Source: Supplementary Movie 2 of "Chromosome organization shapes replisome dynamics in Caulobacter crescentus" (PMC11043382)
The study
The authors use time-lapse fluorescence microscopy of live Caulobacter crescentus, a bacterium that replicates its single circular chromosome only once per cell cycle, to follow the replisomes, the protein machines that copy the two chromosome arms. They ask how the two sister replisomes are arranged in the cell during replication.

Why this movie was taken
Much of the study follows the β-clamp, DnaN. This movie follows another replisome component, the single-stranded DNA binding protein SSB, in the wild-type CB15N background. SSB is fused to superfolder GFP and expressed from a xylose-inducible promoter (xylose added 2 h before imaging). It is a single field of cells on an M2G agarose pad at 28 °C. Grey is phase contrast, showing cell shape; cyan is SSB-sfGFP. Frames are 2 min apart; the printed clock (h:min) runs from 00:00 to 03:18. Scale bar 10 µm.

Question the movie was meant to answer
Where is the SSB signal within each cell, and how does its distribution change over time as cells grow and divide?

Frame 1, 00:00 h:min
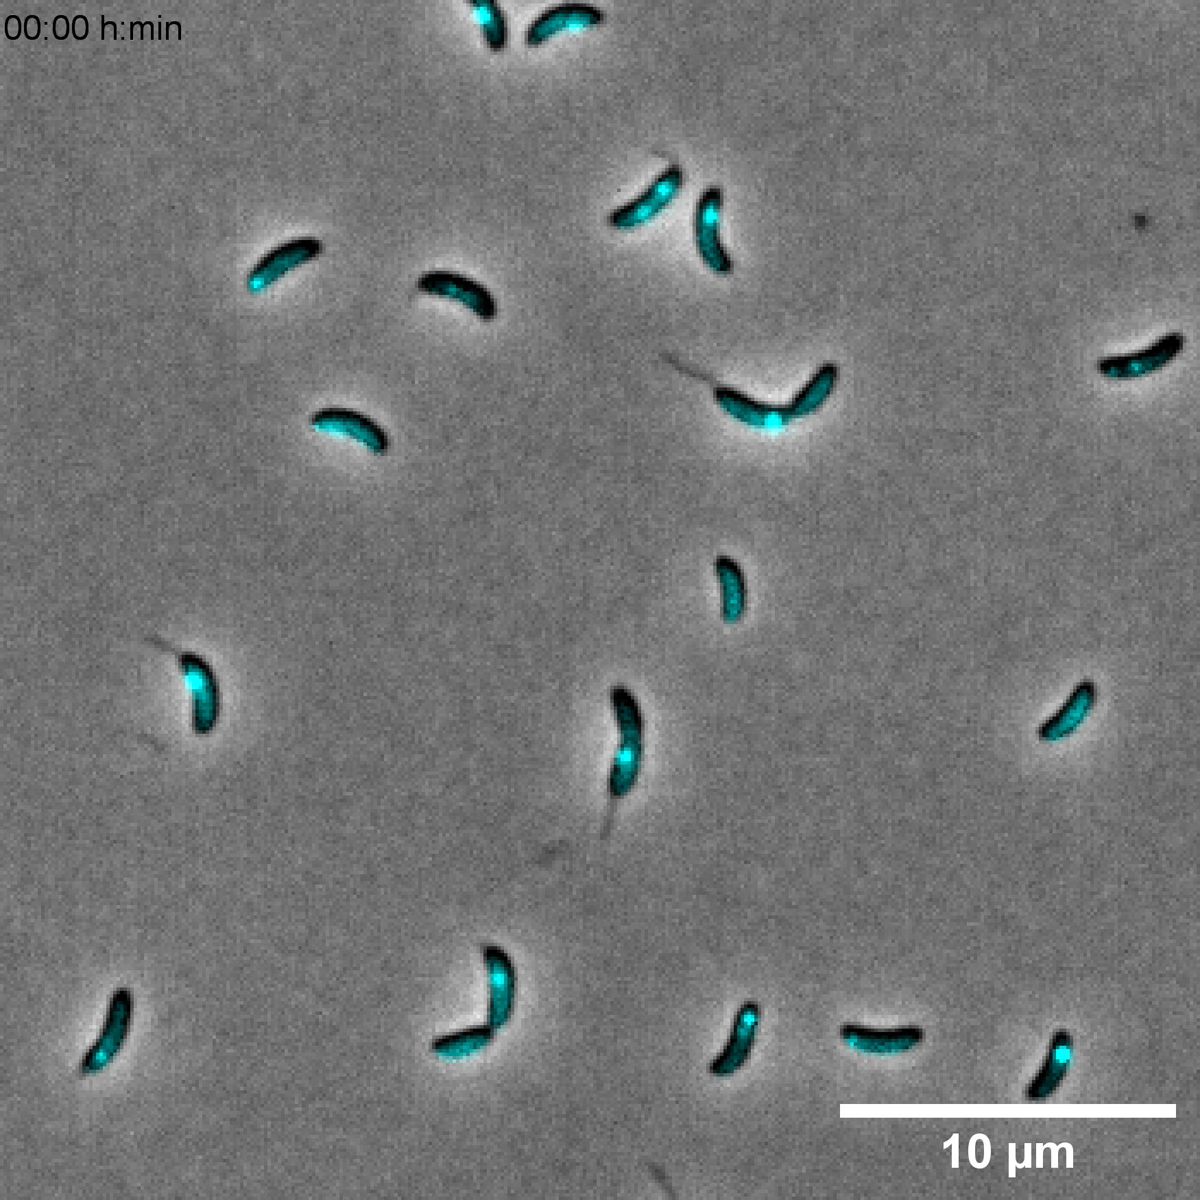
Each Caulobacter cell copies its one circular chromosome once per cycle. In earlier work, a motile swarmer cell waits in G1, then becomes a stalked cell and starts replication at the origin, which is anchored at the old, stalked pole. Two replisomes then copy the two arms toward the terminus, which ends up near the future division site. SSB coats the single strands exposed at each fork, so SSB-sfGFP should collect into foci where forks are active and spread through the cytoplasm where they are not. The movie tests whether the sister forks' SSB stays together or separates, and where it goes.

The population is unsynchronised, so this frame already samples much of the cycle. Several short cells have only diffuse SSB, as expected of G1 swarmers. Others hold one focus near a pole, including a stalked cell with its focus beside the stalk, which fits recently started replication. One cell has two distinct foci along its length, probably separated sister replisomes. A deeply constricted stalked cell keeps one bright focus beside the constriction, consistent with forks finishing near the terminus. In another constricted pair, only one half has a focus, perhaps a stalked half already replicating again. Brightness differs between cells, probably partly from uneven xylose induction, so position is more informative than intensity.

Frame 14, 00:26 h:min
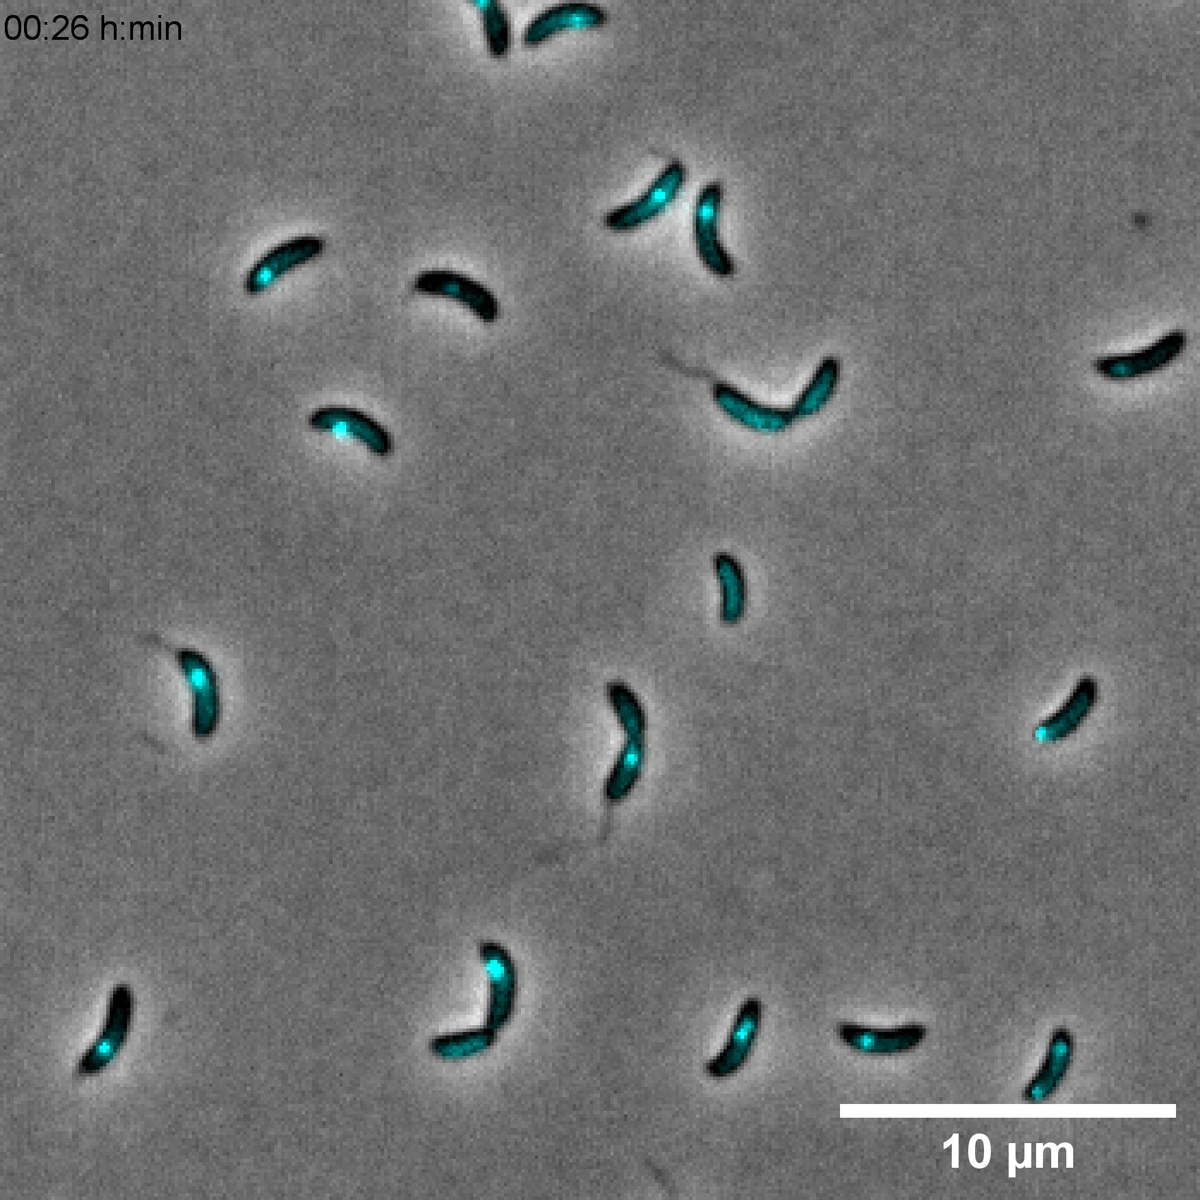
Replication ends in one cell and starts in others, and SSB moves between forks and cytoplasm accordingly. The deeply constricted stalked cell keeps its bright focus through 00:14, then loses it by 00:16 as both halves brighten diffusely. Its forks have probably met near the terminus, removing the single-stranded DNA and releasing SSB before the halves visibly separate. The other long stalked cell constricts more deeply but retains a focus beside the constriction, so it is probably still finishing; from 00:16 to 00:20 this focus holds nearly all of its visible SSB.

A short, previously diffuse cell gains a focus at one pole from 00:24, clear at 00:26, as expected if forks have just assembled at the pole-anchored origin; another short cell stays diffuse, probably still in G1. In some replicating cells, the polar focus shifts inward. Sister forks do not keep a fixed spacing: the cell that began with two foci shows mostly one, while a single-focus cell shows two, toward opposite ends, at 00:24 and 00:26. Probably they merge and separate, although a fork leaving focus could mimic merging.

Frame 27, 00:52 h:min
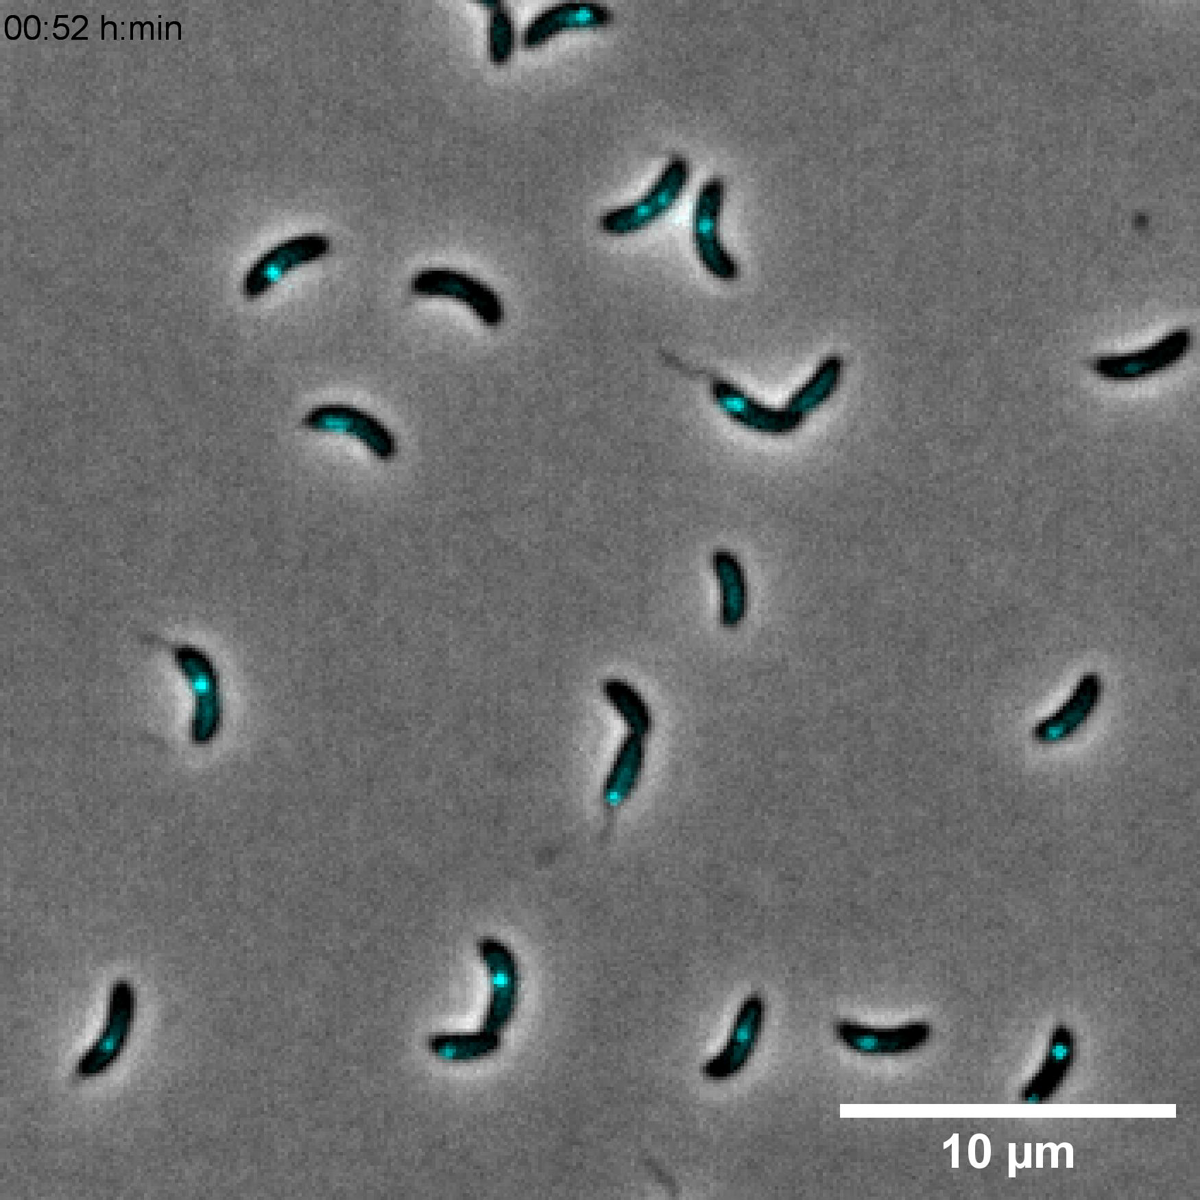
Stalked halves restart replication while their swarmer halves wait. In the long stalked cell still finishing at 00:26, the focus beside the constriction disappears between 00:36 and 00:38, and a new one sits at the stalked pole by 00:52, about 14 min later. The stalked half stays diffusely bright while the swarmer half is left several times dimmer, so a closed septum probably keeps the released SSB in the half that held the forks. The stalked cell that finished earlier regains a focus near its stalk from 00:32, which then shifts inward; its swarmer half remains diffuse. Known CtrA activity in swarmer cells, blocking the origin (PMC2714070), would explain this delay.

In the lower pair, the previously diffuse half now forms a focus near the pole away from the division site, probably a swarmer half leaving G1. Its replicating partner shows two foci at 00:44 but one at 00:48, supporting brief separation and re-merging of sister replisomes. The isolated short cell remains diffuse, probably still in G1.

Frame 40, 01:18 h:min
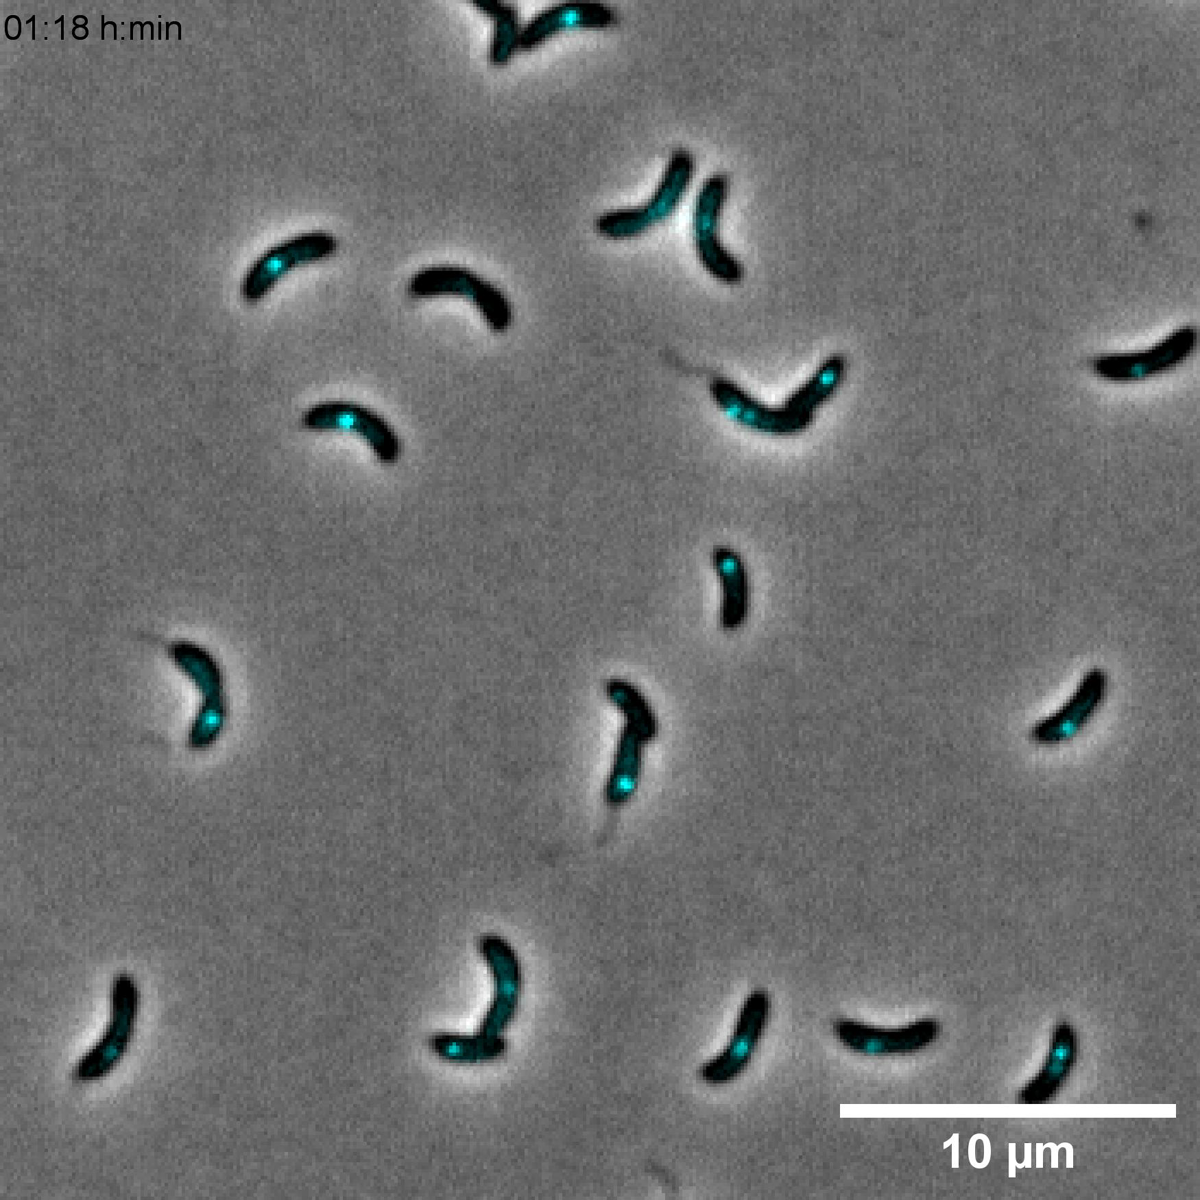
Swarmer halves and the isolated G1 cell now begin replication, while forks elsewhere separate and rejoin. The isolated short cell stays diffuse until about 01:00, then gathers SSB near one pole, faintly at first and clearly by 01:10, supporting fork assembly at a pole-anchored origin. In the stalked cell that finished first, the swarmer half gains a focus near its outer pole by 01:10, almost 40 min after its stalked sibling restarted. The other long stalked cell's swarmer half gains a faint outer-pole focus at 01:18, about 26 min after its sibling. These delays fit a G1 block, probably maintained by CtrA. The first cell's stalked half shows two foci at 01:18, so its sister forks have probably separated.

Another cell's separated foci give way to one brighter focus at 01:04, favouring re-merging over loss of one fork. In the bent cell near the top, two foci likewise condense into one bright focus at 01:04; its SSB looks diffuse at 01:08, is focal again from 01:10 and dims at 01:18, so a diffuse frame alone does not show termination. The left stalked cell's focus crosses midcell into its swarmer half as the cell constricts, so late forks need not stay exactly at the division site.

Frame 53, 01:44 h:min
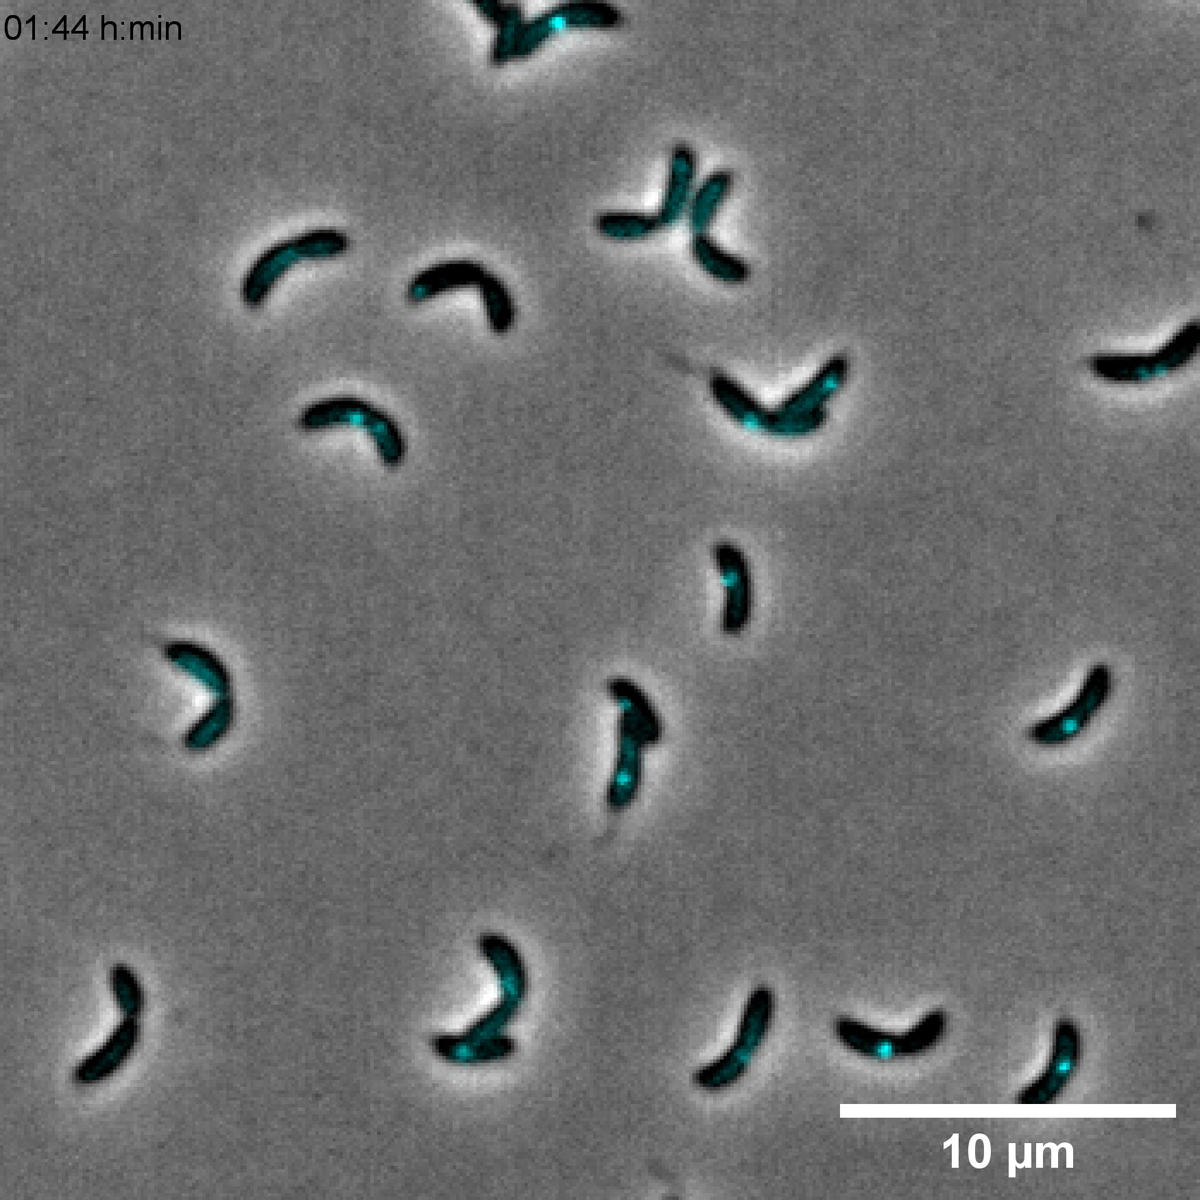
Several cells finish copying and release SSB before their halves separate, and two already restart. The bent cell near the top shows two foci again at 01:20 but none from 01:24, and the lower-left cell loses its last focus by 01:28. The left stalked cell keeps its focus in the swarmer half through 01:30; by 01:32 it is gone, and signal in the stalked half has risen more than twofold. The released SSB must have crossed the constriction, so these halves probably still shared cytoplasm. In the upper pair, the right-hand cell holds SSB near its constriction until about 01:38, then turns diffuse. These losses probably mark fork convergence. The dim cell loses its weak focus by 01:22 and forms a polar one from 01:40; the bent cell does so at 01:42, in both cases at the pole with a short stalk.

Elsewhere, forks remain dynamic. The upper-left cell goes from one focus to several, looks diffuse at 01:32, then shows foci again before fading at 01:44. A brief loss need not mean termination; foci may leave the focal plane or SSB occupancy may fluctuate. Its lower neighbour splits one focus into two, whereas a constricting cell near the bottom keeps a single focus that reaches midcell. The isolated cell's polar focus moves inward, supporting ongoing replication.

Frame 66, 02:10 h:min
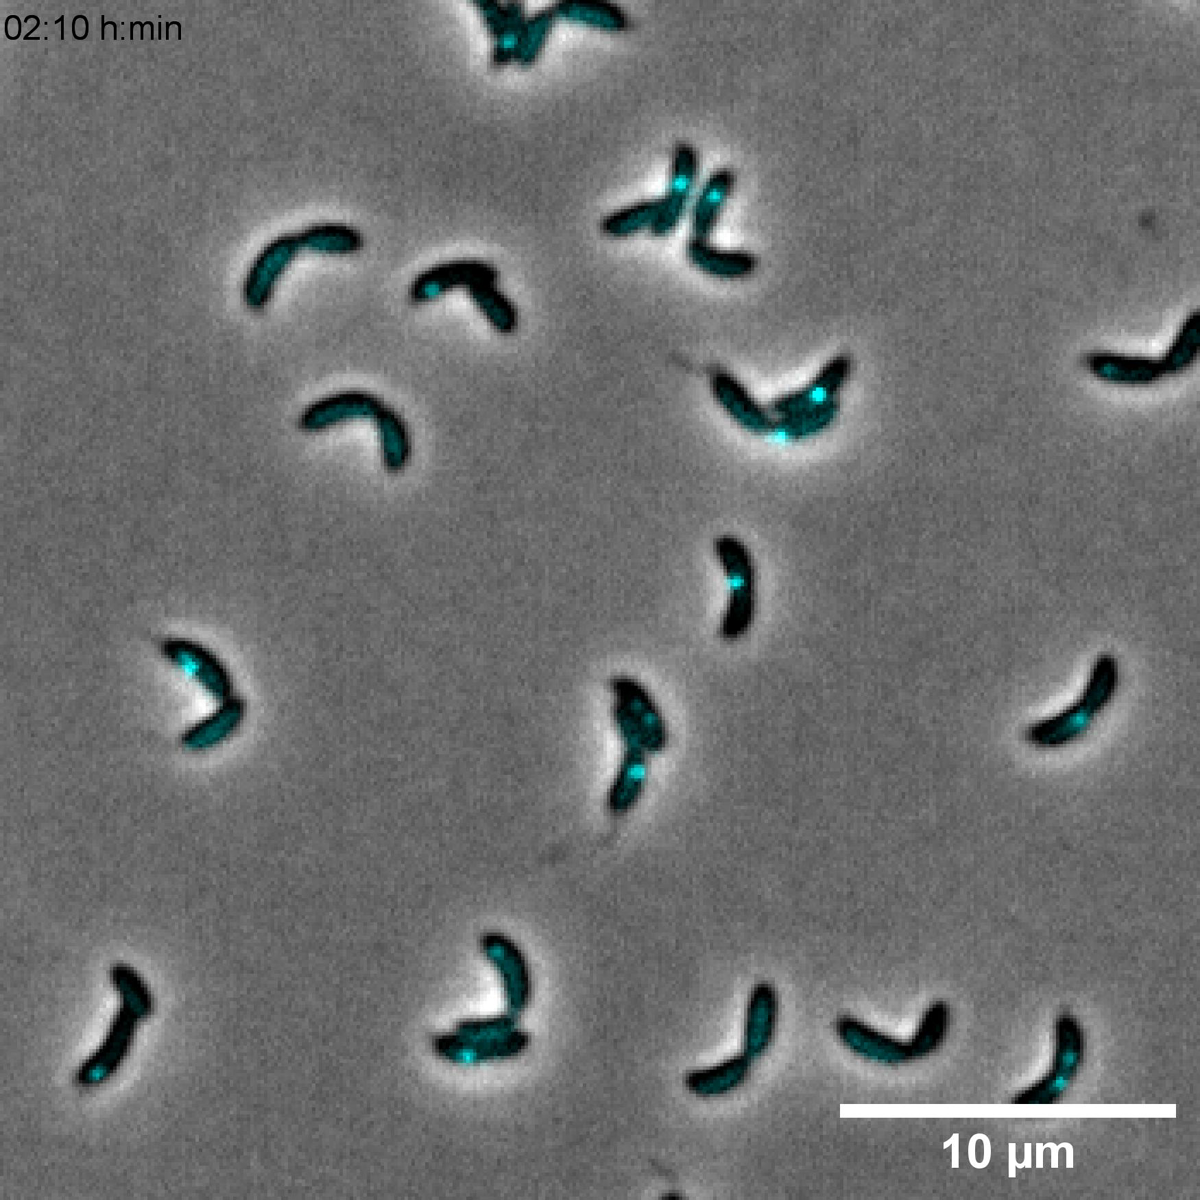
Several cells finish replication almost together, while stalked halves that finished earlier begin another round. In the upper-left cell, a focus is back at 01:46, so the fading at 01:44 was not termination; SSB looks diffuse again at 01:50, then forms one bright focus beside the constriction until 02:00. It is gone from 02:02 through 02:10, a more convincing end. Its lower neighbour's scattered SSB condenses into one bright focus beyond midcell by 01:56, then disperses by 01:58, probably because its sister forks meet there. Of two constricting cells near the bottom, one loses its focus by 01:58 and the other by 02:06. The upper cell of the lower pair loses its by 01:54 and regains one at its outer pole about 12 min later.

The left stalked cell gains a focus near its stalked pole at 02:00 to 02:02, about half an hour after release, while its swarmer half remains diffuse. Each upper-pair cell and the lower-left cell likewise holds a new focus in only one half. A stalk marks that half in the left member of the pair and in the lower-left cell, consistent with CtrA delaying the sibling. The isolated cell's focus dims at 02:02 but recovers nearer midcell, so replication probably continues.

